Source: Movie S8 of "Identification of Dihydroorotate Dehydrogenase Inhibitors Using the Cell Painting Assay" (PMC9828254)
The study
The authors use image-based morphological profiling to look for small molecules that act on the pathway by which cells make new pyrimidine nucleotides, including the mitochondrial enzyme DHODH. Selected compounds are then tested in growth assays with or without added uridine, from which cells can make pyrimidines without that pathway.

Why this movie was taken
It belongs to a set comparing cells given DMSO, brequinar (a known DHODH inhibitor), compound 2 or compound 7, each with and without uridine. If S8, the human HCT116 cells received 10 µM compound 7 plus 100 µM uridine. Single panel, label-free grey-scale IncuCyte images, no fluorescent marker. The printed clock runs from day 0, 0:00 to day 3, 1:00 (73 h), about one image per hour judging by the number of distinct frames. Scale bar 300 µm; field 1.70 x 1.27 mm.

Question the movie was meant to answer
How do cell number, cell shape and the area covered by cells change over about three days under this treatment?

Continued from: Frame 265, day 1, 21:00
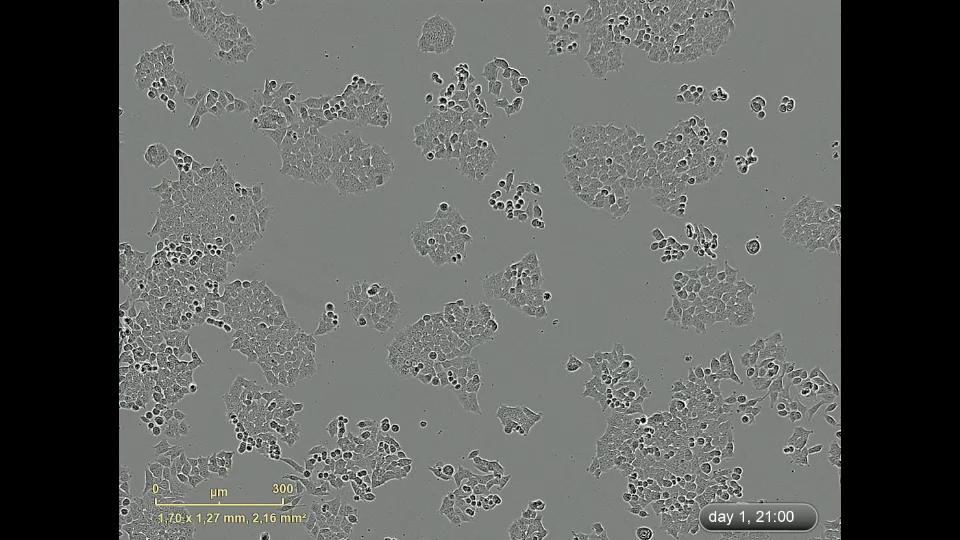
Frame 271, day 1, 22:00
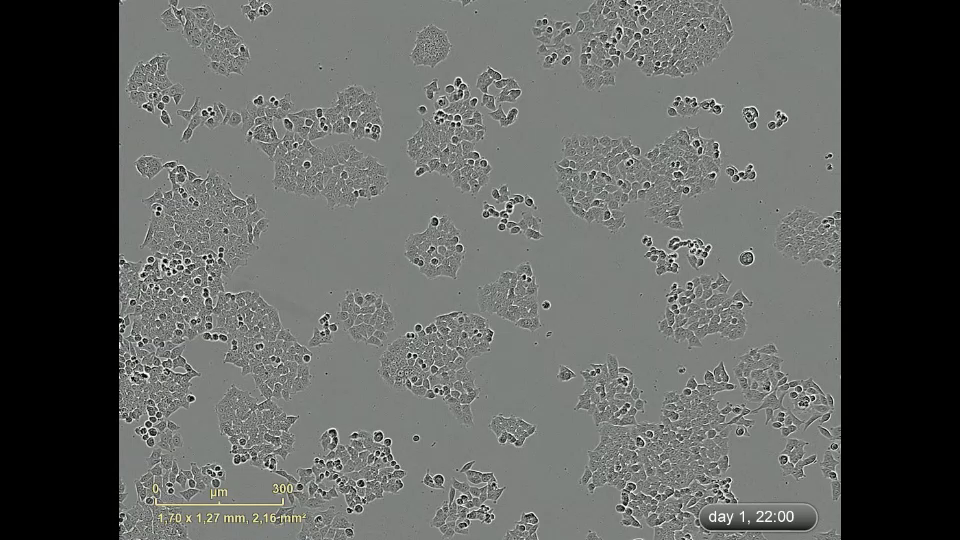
Daughter cells are rejoining their islands while others complete division. In the paired island right of centre, the column of small round cells along the lower tail flattens into the sheet within this hour, and most round cells in the triangular island near the centre do the same, probably through renewed integrin and cadherin contacts. The flat island below the paired one shows the opposite step: a few larger round cells on its upper-left rim give way to more numerous, smaller ones, as expected from mitosis. Above it, elongated cells in the loose cluster become a tight group of small round cells, so spreading there is still uneven.

One dark, rough-surfaced round cell at the edge of the triangular island is now separated from it, possibly shed and dying; death is not widespread. The large round body persists and contains several rounded compartments, favouring a multinucleated or vacuolated giant cell, though a tight cell ball remains possible. Division at 46 h still suggests adequate pyrimidines, from an unresolved source.

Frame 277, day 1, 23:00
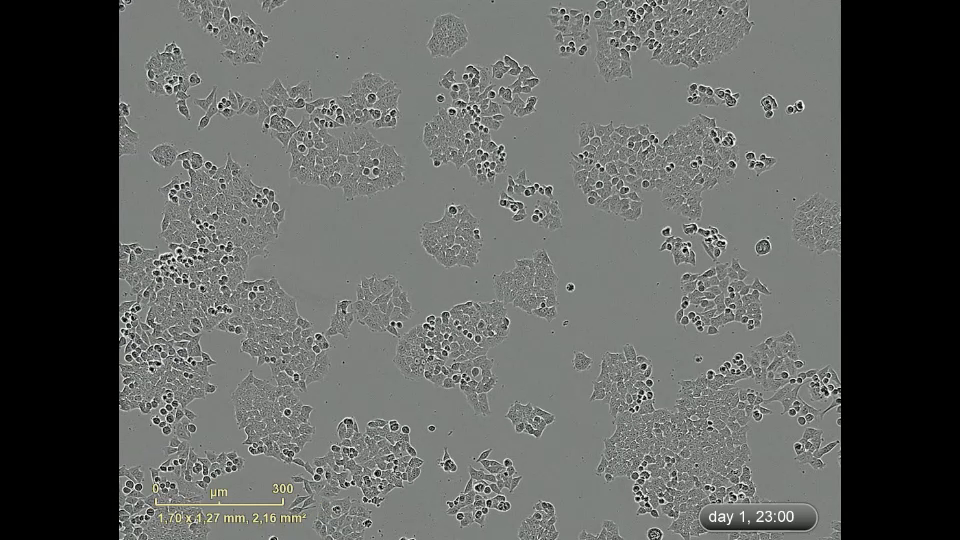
Daughter cells are reattaching in several islands while new cells round up elsewhere, sometimes within the same island. In the flat island below the paired one, most small round cells on the upper-left rim of 22 h have flattened into the sheet, which supports reading them as daughters, while new small round cells appear along its lower left and lower right. The paired island's left lobe gains round doublets, probably fresh divisions, and a few larger round cells likely still in mitosis.

The loose cluster above the flat island partly respreads, its left half flattening with pointed edges. Left of centre, a small round group flattens and meets the neighbouring rosette, so spreading and probably cadherin contacts join islands without adding cells.

The dark cell shed beside the triangular island stays detached, and the large round body persists. Death remains rare, so pyrimidines still appear sufficient at 47 h, whatever their source.

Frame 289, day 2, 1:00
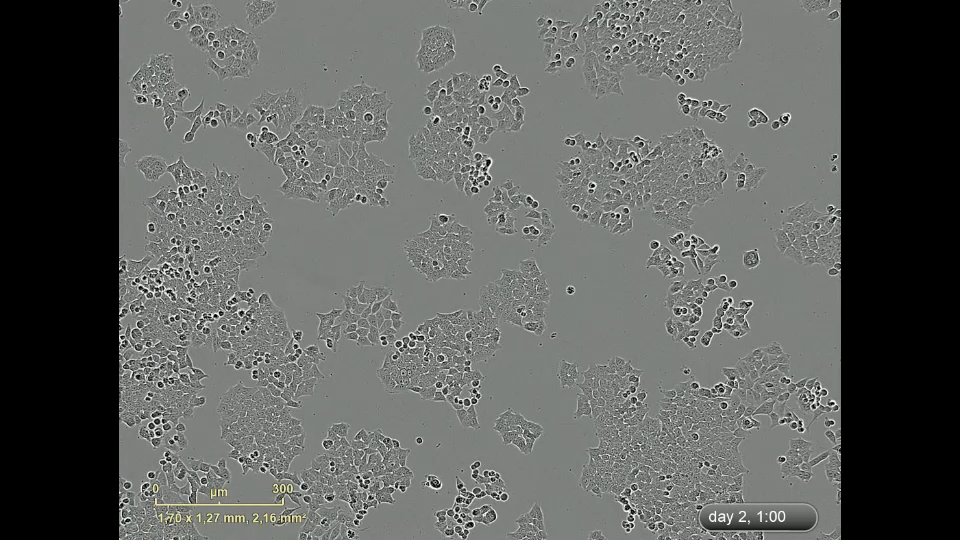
The islands are consolidating into wider sheets, while two looser groups round up and open gaps. In the upper-left paired island, the band of round cells between the two lobes flattens over two hours and the lobes become one sheet, as expected if daughters rebuild integrin and cadherin contacts. The triangular island near the centre also now meets its larger neighbour, and round cells along the right rim of the left lobe of the large lower-right sheet are absorbed.

The flat island at right does the opposite: many cells round within the first hour, and by the second they ring a new gap. The loose group at bottom centre changes similarly. Clustered divisions probably contribute, but cells losing adhesion and pulling away from one another would also open gaps.

The large round body, round for about 46 hours, now has a rougher, more angular outline and may be starting to attach. Widespread death remains absent, so pyrimidines still appear sufficient at 49 h.

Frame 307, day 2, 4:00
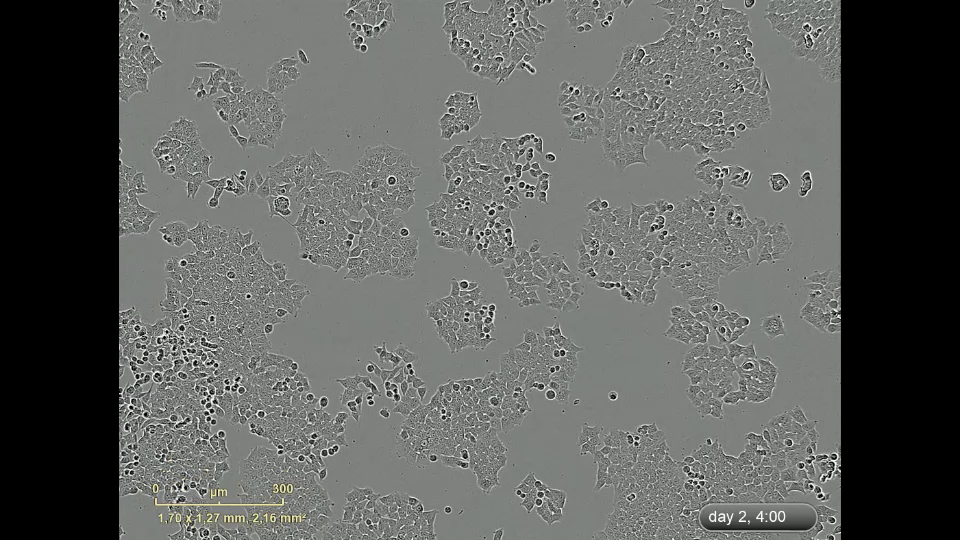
Daughter cells respread and close gaps over these three hours, while a previously flat island rounds up and loosens. The ring at right flattens and its gap is almost closed by 4 h; the loose group above it also respreads. Opening there was therefore temporary, probably reflecting clustered division and slow reattachment rather than lasting loss of adhesion. Left of centre, a flat island gains many small round cells in pairs and clumps by 3 h, then gaps widen among them, as expected if mitotic cells and new daughters release their contacts. Round cells in the upper crowded island settle into a smooth sheet, though its lower-left part stays busy with round cells.

The large round body has flattened into a small pointed patch, which shows it was alive and able to attach. The patch has one central cluster of compartments and no visible borders between cells, so a giant cell with a lobed nucleus or several nuclei is likelier than a ball of cells. Failed cytokinesis at 17 to 19 h on day 0 would explain such a cell. The shed dark cell drifts relative to the islands, confirming it is unanchored. Death remains rare at 52 h, so pyrimidines still appear sufficient.

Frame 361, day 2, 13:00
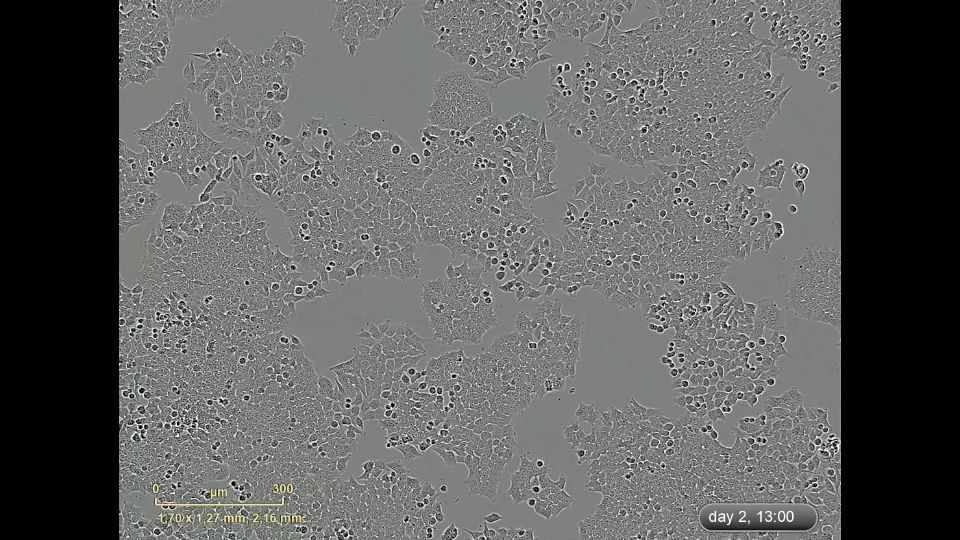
The islands are knitting into a nearly continuous epithelial network as dividing cells flatten and join neighbours, and cover rises from about 55 to 76% of the field. In the crowded left sheet, about half the round cells are absorbed by 10 to 11 h and its lower cleft narrows and then seals, as expected if daughters rebuild integrin adhesions and cadherin junctions. The upper-left paired island meets the central island by about 10 h, which in turn reaches the large island on its right; the loose group left of the triangular island flattens and joins it. A small clump above the central island becomes a smooth patch of tightly packed cells.

The former large round body spreads into a thin disc roughly 65 µm across, with one lobed centre and no internal borders, as expected of a single giant, probably multinucleated cell. By 13 h it touches its neighbours.

Division has not stopped: round cells and pairs multiply in the upper-right sheet and the lower-right island late in the interval. As bare substrate shrinks, covered area will increasingly underestimate proliferation.

Widespread death is still not visible. After 61 h of repeated division, stored pyrimidine pools alone are an unlikely explanation, leaving uridine salvage, residual de novo synthesis or both. In the sister movies whose growth stalls, round cells were already scarce well before this.

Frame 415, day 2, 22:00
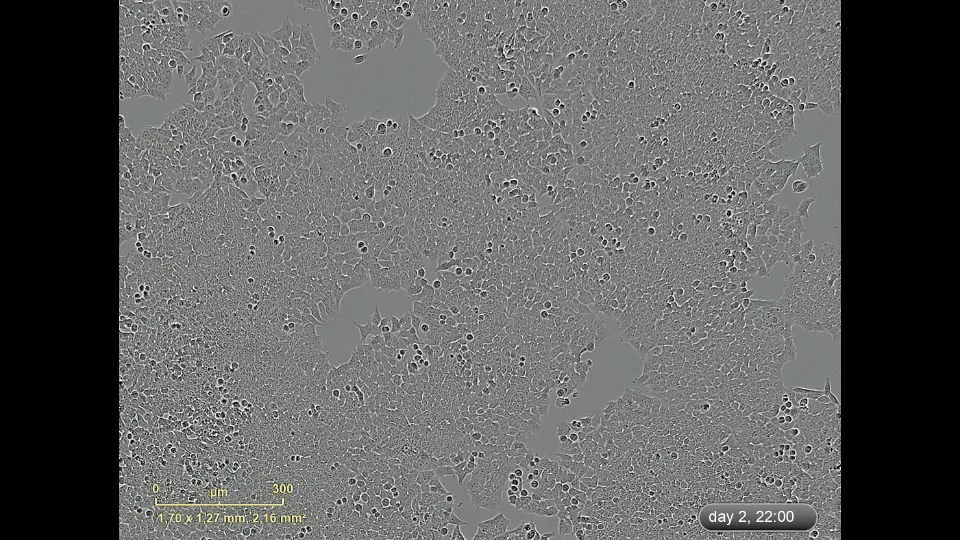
The cells now close the network into a nearly continuous sheet, covering about nine tenths of the field and leaving a few enclosed gaps and bare ground along the right edge. Around the gap left of centre, the rim cells elongate toward the bare substrate by 20 to 22 h while the gap shrinks to about half its area, suggesting lamellipodial crawling, with division adding cells behind.

Division continues inside the sheet. The lower-right island, already filling with round cells at 12 to 13 h, is crowded with them at 14 h, then largely flattens by 17 h, so clustered mitosis and reattachment took about five hours there. Below the left gap, round cells multiply at 17 to 19 h and many are absorbed by 22 h. A dense group at far lower left keeps many small round cells throughout; repeated division, crowding or extrusion could each explain this.

Across the field, recognisable round cells fall by roughly a third, either because division slows in the crowded sheet or because packing hides them. Cell packing becomes finer in many areas, so with coverage nearly saturated, area now hides growth. Widespread death is not visible at 70 h. Pyrimidine supply therefore supported growth almost to confluence, consistent with uridine rescue but not proof of a block.

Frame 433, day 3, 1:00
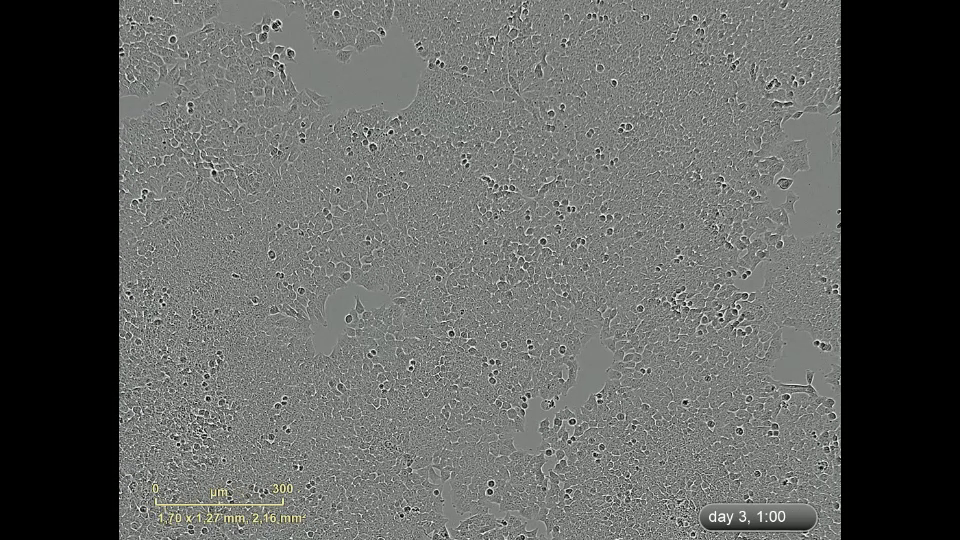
The cells are now sealing the last gaps, through both crawling and probably the addition of daughter cells. The gap left of centre loses about a third of its area over three hours while its rim cells stay elongated toward the bare substrate, as expected for lamellipodial migration. A single round cell now sits inside it, either a rim cell entering mitosis or one that has let go. The lower-right gap loses nearly half its area, the larger gap near the top closes much more slowly, and the round cluster at bottom centre flattens into the sheet.

Division probably continues: a fresh patch of round cells appears at right by 23 h, and pointed cells beside the top gap give way to round ones. The far lower-left group keeps about as many round cells as before, so division, crowding and extrusion all remain possible there. Round cells are sparser overall, down by about a quarter in three hours, but so short a time cannot separate respreading from slowing at confluence.

By 73 h, the cells have gone from sparse to almost confluent without widespread death. Pyrimidine supply was sufficient; the matching arm without uridine and DMSO controls must show whether uridine was responsible.

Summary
HCT116 cells grow by coupling pyrimidine-dependent division to adhesion. Cells round up to divide, and daughters probably regrip through integrins and rejoin neighbours through cadherins. At 0 h the population is sparse, with many cells round or poorly spread. During the first 16 h some groups gain cells and begin flattening, so early area gain is partly spreading. From about 20 h, rounding, appearance of smaller paired cells and respreading recur across islands, sometimes within one to three hours, sometimes over nine. By 32 h there are distinct multicellular islands; by 42 to 47 h they have widened and many have fused. Between 49 and 61 h they knit into a network, which closes almost completely by 70 to 73 h through continued division and probable crawling at gap edges. Recognisable round cells number about 250 to 300 for most of the movie, then fall by more than half as the sheet closes. Widespread death never appears. Pyrimidine supply therefore supported growth throughout. Known routes are uridine salvage and DHODH-dependent synthesis; the movie cannot separate them.

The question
The movie answers the descriptive question fairly clearly for this one condition, but the treatment question only partly. Cell number rises strongly, probably from a few hundred to several thousand by eye; field shift and dense packing prevent exact counts. Covered area goes from about 8% of the field at 0 h, through about a quarter at 32 h and nearly half at 47 h, to about 93% at 73 h. Shape changes from round cells and spindles to tightly packed polygons, with repeated transient rounding. The frames at 0, 32, 42, 47 and 73 h show this best.

Five other movies of the set give a comparison, although their files do not name the treatments. Three stall at roughly 40 to 60% cover, gaining little after about 50 h; two go on to confluence like this one, one of them from a denser start. The stalled populations also divide and spread during the first day, so early growth here says nothing about rescue. They part from this movie by about 37 to 42 h, when their round cells become scarce while this movie keeps nearly 300. The present cells therefore behave unlike those stalled populations. If those are the inhibitor arms without uridine and this is S8, that fits uridine rescue, but uninhibited cells would look the same.

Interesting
First, cells within an island often round and divide close together, then respread at different speeds. This could reflect shared lineage timing, or local loss of adhesion. I am fairly confident of the clustering, less of the cause. Lineage tracking with a FUCCI cell-cycle reporter and a histone marker would separate them.

Second, a large round body at right is single from 2 h, pinches into three and then two lobes at 17 to 18 h, becomes one sphere again by 19 h, stays round until about 48 h, then spreads into a thin disc with a lobed centre and no internal borders. Failed multipolar cytokinesis giving a giant cell explains this best; I am fairly confident it is one cell, less of how many nuclei it has. A similar body sits at the bottom edge at 32, 42 and 47 h. Other compact bodies come apart into several cells, so not every one is a giant cell. Nuclear and membrane dyes would tell, and frequencies across treatments would test a drug link.

Third, cells at 73 h look smaller in the dense left sheet than beside gaps, and round cells become rarer near confluence, as they do in the other growing movies. Crowding may limit spreading and slow cycling, though packing also makes round cells harder to recognise. EdU labelling and YAP localisation against local density would test this.

